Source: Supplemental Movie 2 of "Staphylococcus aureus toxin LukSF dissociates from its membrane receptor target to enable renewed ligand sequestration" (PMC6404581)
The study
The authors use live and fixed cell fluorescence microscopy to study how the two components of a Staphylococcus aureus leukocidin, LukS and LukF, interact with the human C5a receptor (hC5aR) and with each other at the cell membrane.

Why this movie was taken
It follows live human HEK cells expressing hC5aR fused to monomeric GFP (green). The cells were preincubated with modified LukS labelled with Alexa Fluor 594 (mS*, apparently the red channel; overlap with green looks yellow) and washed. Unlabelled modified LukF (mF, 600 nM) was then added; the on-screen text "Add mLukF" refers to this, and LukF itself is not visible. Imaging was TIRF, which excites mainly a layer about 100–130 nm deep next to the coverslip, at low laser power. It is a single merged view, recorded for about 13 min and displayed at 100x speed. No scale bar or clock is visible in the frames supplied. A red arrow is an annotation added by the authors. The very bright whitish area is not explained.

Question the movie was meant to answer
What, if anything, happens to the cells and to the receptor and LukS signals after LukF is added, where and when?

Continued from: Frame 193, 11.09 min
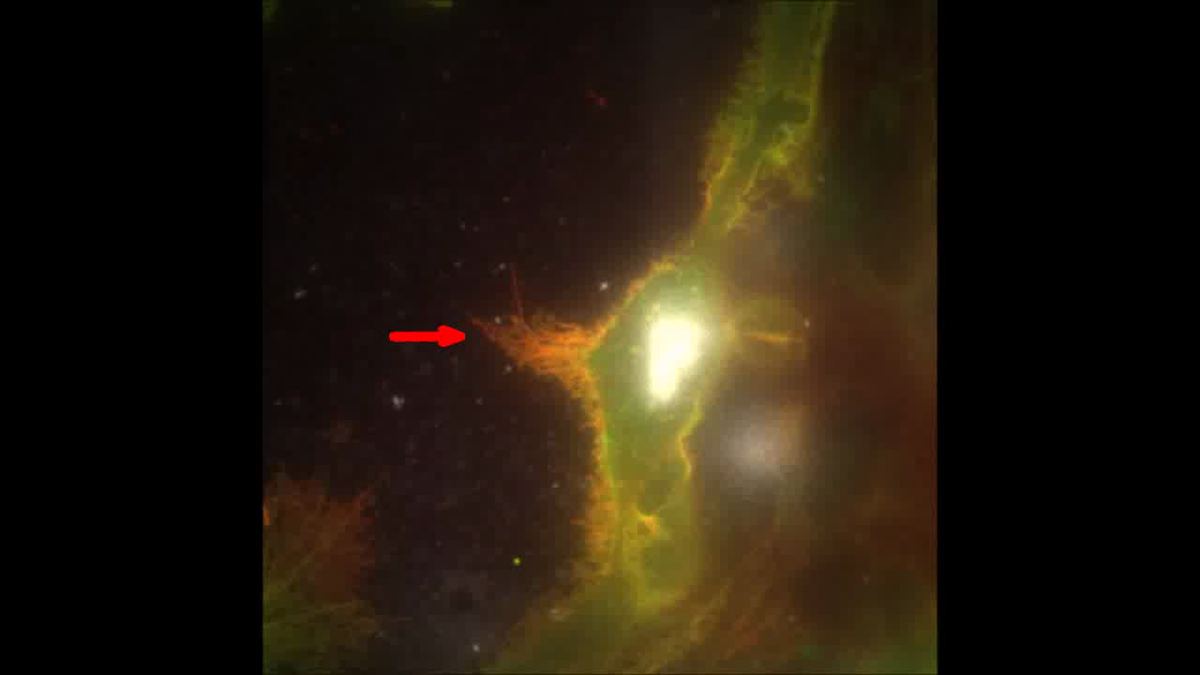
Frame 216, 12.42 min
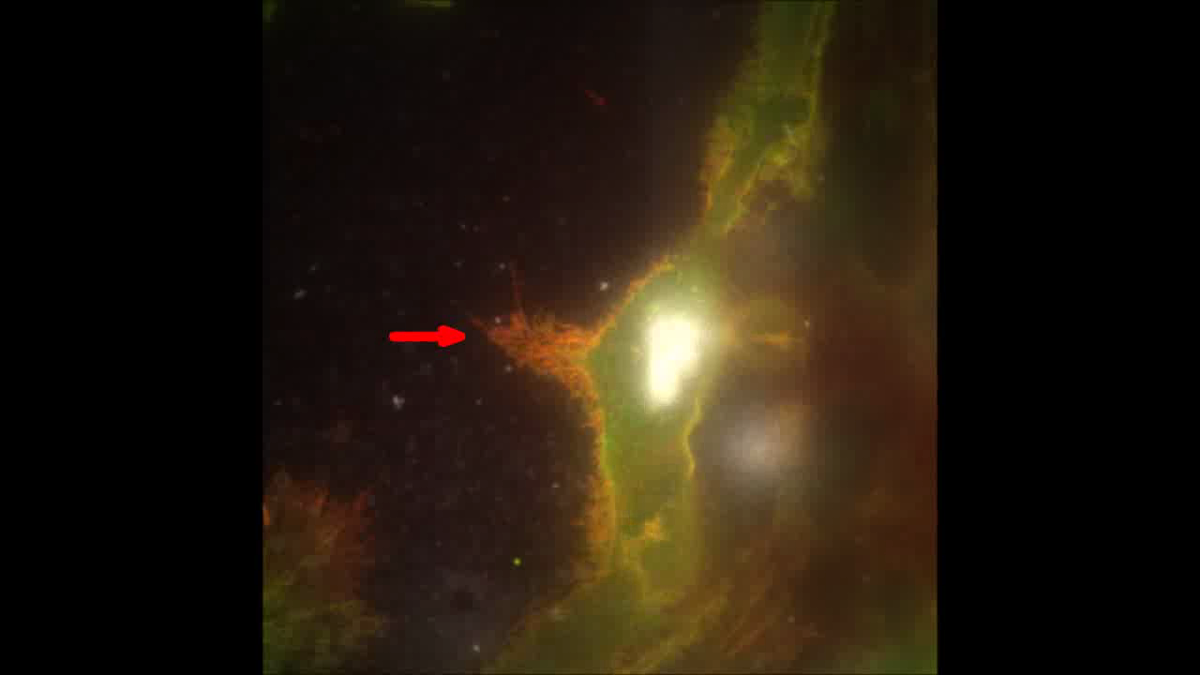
The cells now begin to lose their settled shape, first on the underside and then along their thin processes. The branched fold in the lower body starts to change at about 11.2 min: its arms shorten, it becomes a short bar by 11.8 min, and by 12.42 min it is a compact patch with darker membrane opening beside it. Membrane is probably peeling from the glass around a remaining contact or fold. On its own this could be ordinary remodelling, but it does not stay alone.

The neighbouring cell follows from about 11.5 min, when fine processes at its lower fringe give way to rounded lobes carrying receptor and LukS. From about 11.9 min thin side strands of the upper extension pull back, and processes toward the tip of the marked fan thicken and merge into small, rounded, LukS-rich bulges. Pore-driven entry of ions and water could swell thin processes in this way, and the spread over two cells makes chance remodelling less likely, but loss of their actin support would look similar.

Receptor in the fan falls by about a tenth here, much faster than in the minutes before, so bleaching alone no longer accounts for the dimming. LukS falls too in the middle of the fan and along the fringe, while it rises at the fan's tip. This fits membrane and toxin shifting or leaving the layer near the glass better than receptor parting from LukS. The cell body remains attached, and the fixed receptor-bearing particle stays alone.

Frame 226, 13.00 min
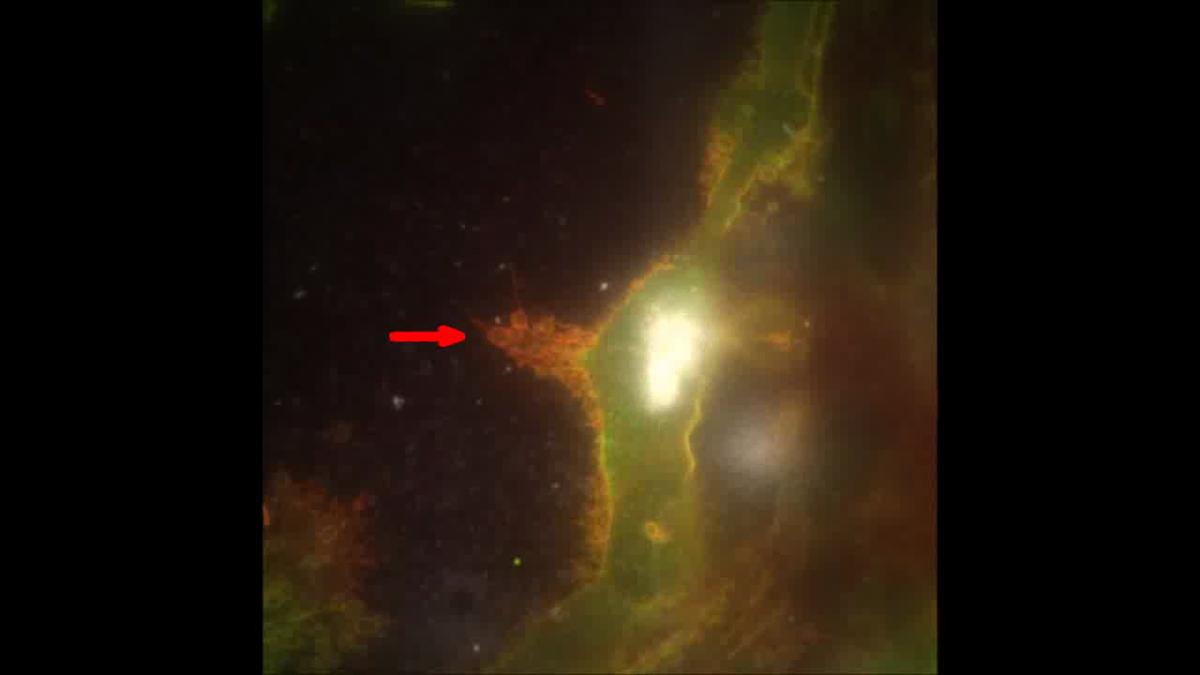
The cells' thin processes are now rounding up in several places, the clearest sign of possible toxin damage. In the marked fan, the bulges that began about a minute earlier become distinct, with LukS-rich outlines and little receptor signal by about 12.5 min, and they persist to 13.00 min. A ring-shaped outline stands in the neighbouring cell's fringe, and a rounded body sits where a side strand of the upper extension has pulled back. Pore-driven ion and water entry could swell thin processes in this way. The bulges look like forming vesicles, but none visibly detaches.

The balance between LukS and receptor in the fan hardly changes as the bulges round up, so receptor is not visibly released at that moment. The LukS-rich look was built up by the earlier slow drift, for which GFP bleaching remains a competing explanation.

In the lower body, the fold linking the compact patch to the margin disappears by 12.6 min, the membrane beside it darkens as it probably lifts from the glass, and the patch closes into a small ring by 12.83 min. The ring carries both LukS and receptor, and is probably a closed membrane pocket or the rim of an isolated contact. The cell bodies remain attached, without wholesale rounding or lysis.

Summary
HC5aR is the toxin's docking site on these cells, and in other work LukS binds first, then recruits LukF into an eight-subunit pore (PMC3958440). At the start, LukS overlaps receptor on the cell margin and fan-shaped protrusion. For about 11 minutes the cells stay spread. Receptor signal in the fan falls by about 30% and LukS signal rises by about a fifth, smoothly and in step with other fringes, so the membrane looks steadily richer in LukS. A receptor-bearing particle settles nearby at 6.2 min, and an unexplained bright patch over the cell body brightens progressively. Dark areas in the upper extension and lower body are present throughout and are not early lifting.

The visible response begins at about 11.2 min. The lower-body folds contract, leaving a small ring by 12.83 min. The neighbouring cell's fringe rounds into lobes from about 11.5 min. From about 11.9 min rounded, LukS-rich bulges replace fine processes in the fan, and side strands of the upper extension pull back. Pore-driven swelling probably contributes. The main cell neither detaches nor visibly lyses by 13.00 min.

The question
The movie answers this partly. After LukF addition, LukS stays on the membrane while receptor signal falls (0.00, 4.80 and 10.34 min). This slow shift is not evidence of LukF action: in the paper's movie of what appears to be the same cell taking up LukS without LukF, fan receptor signal falls by about half in a similar time. GFP bleaching is enough to explain it. What the LukF-free movie lacks is the late membrane change: there the fan's processes and the lower-body fold persist to the end. The rounding between about 11.2 and 13.00 min, in two cells, is therefore the best candidate for a LukF effect. The authors' legend describes the arrowed structures as vesicles released during lysis. Bulges form here, but release is not seen. In their movie with both subunits labelled, processes likewise become round vesicles outlined by LukS and LukF with little receptor, which supports toxin complexes on such membrane. In this movie LukF is unseen and pores are not measured, so receptor release and pore formation remain inferences, and longer toxin and light exposure than in the LukF-free movie could contribute.

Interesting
1. Damage follows a long lag, then underside folds and fringes of two cells reorganise within about two minutes. Cells may compensate for leakage until a threshold is passed. The timing is fairly certain, the mechanism is not. Calcium or dye-entry imaging across LukF doses, with LukF-free and pore-dead controls, would test it.

2. Bulges form on thin, LukS-rich processes while the cell body keeps its shape. As they form, LukS falls in the middle of the fan and rises at its tip. High toxin density and a large membrane-to-volume ratio may make processes vulnerable, or their actin may collapse. I am fairly confident of the location, but not the cause. Labelled LukF with actin and membrane markers would distinguish these, and electron microscopy would show whether bulges pinch off.

3. Receptor-bearing particles reach the field at 6.2 and 10.75 min. The first carries LukS at about half its receptor signal, the second almost none. They could be shed vesicles with differing toxin loads, or debris. With two particles of unseen origin, confidence is low. Collecting vesicles with and without LukF and measuring their receptor and LukS content would test this.

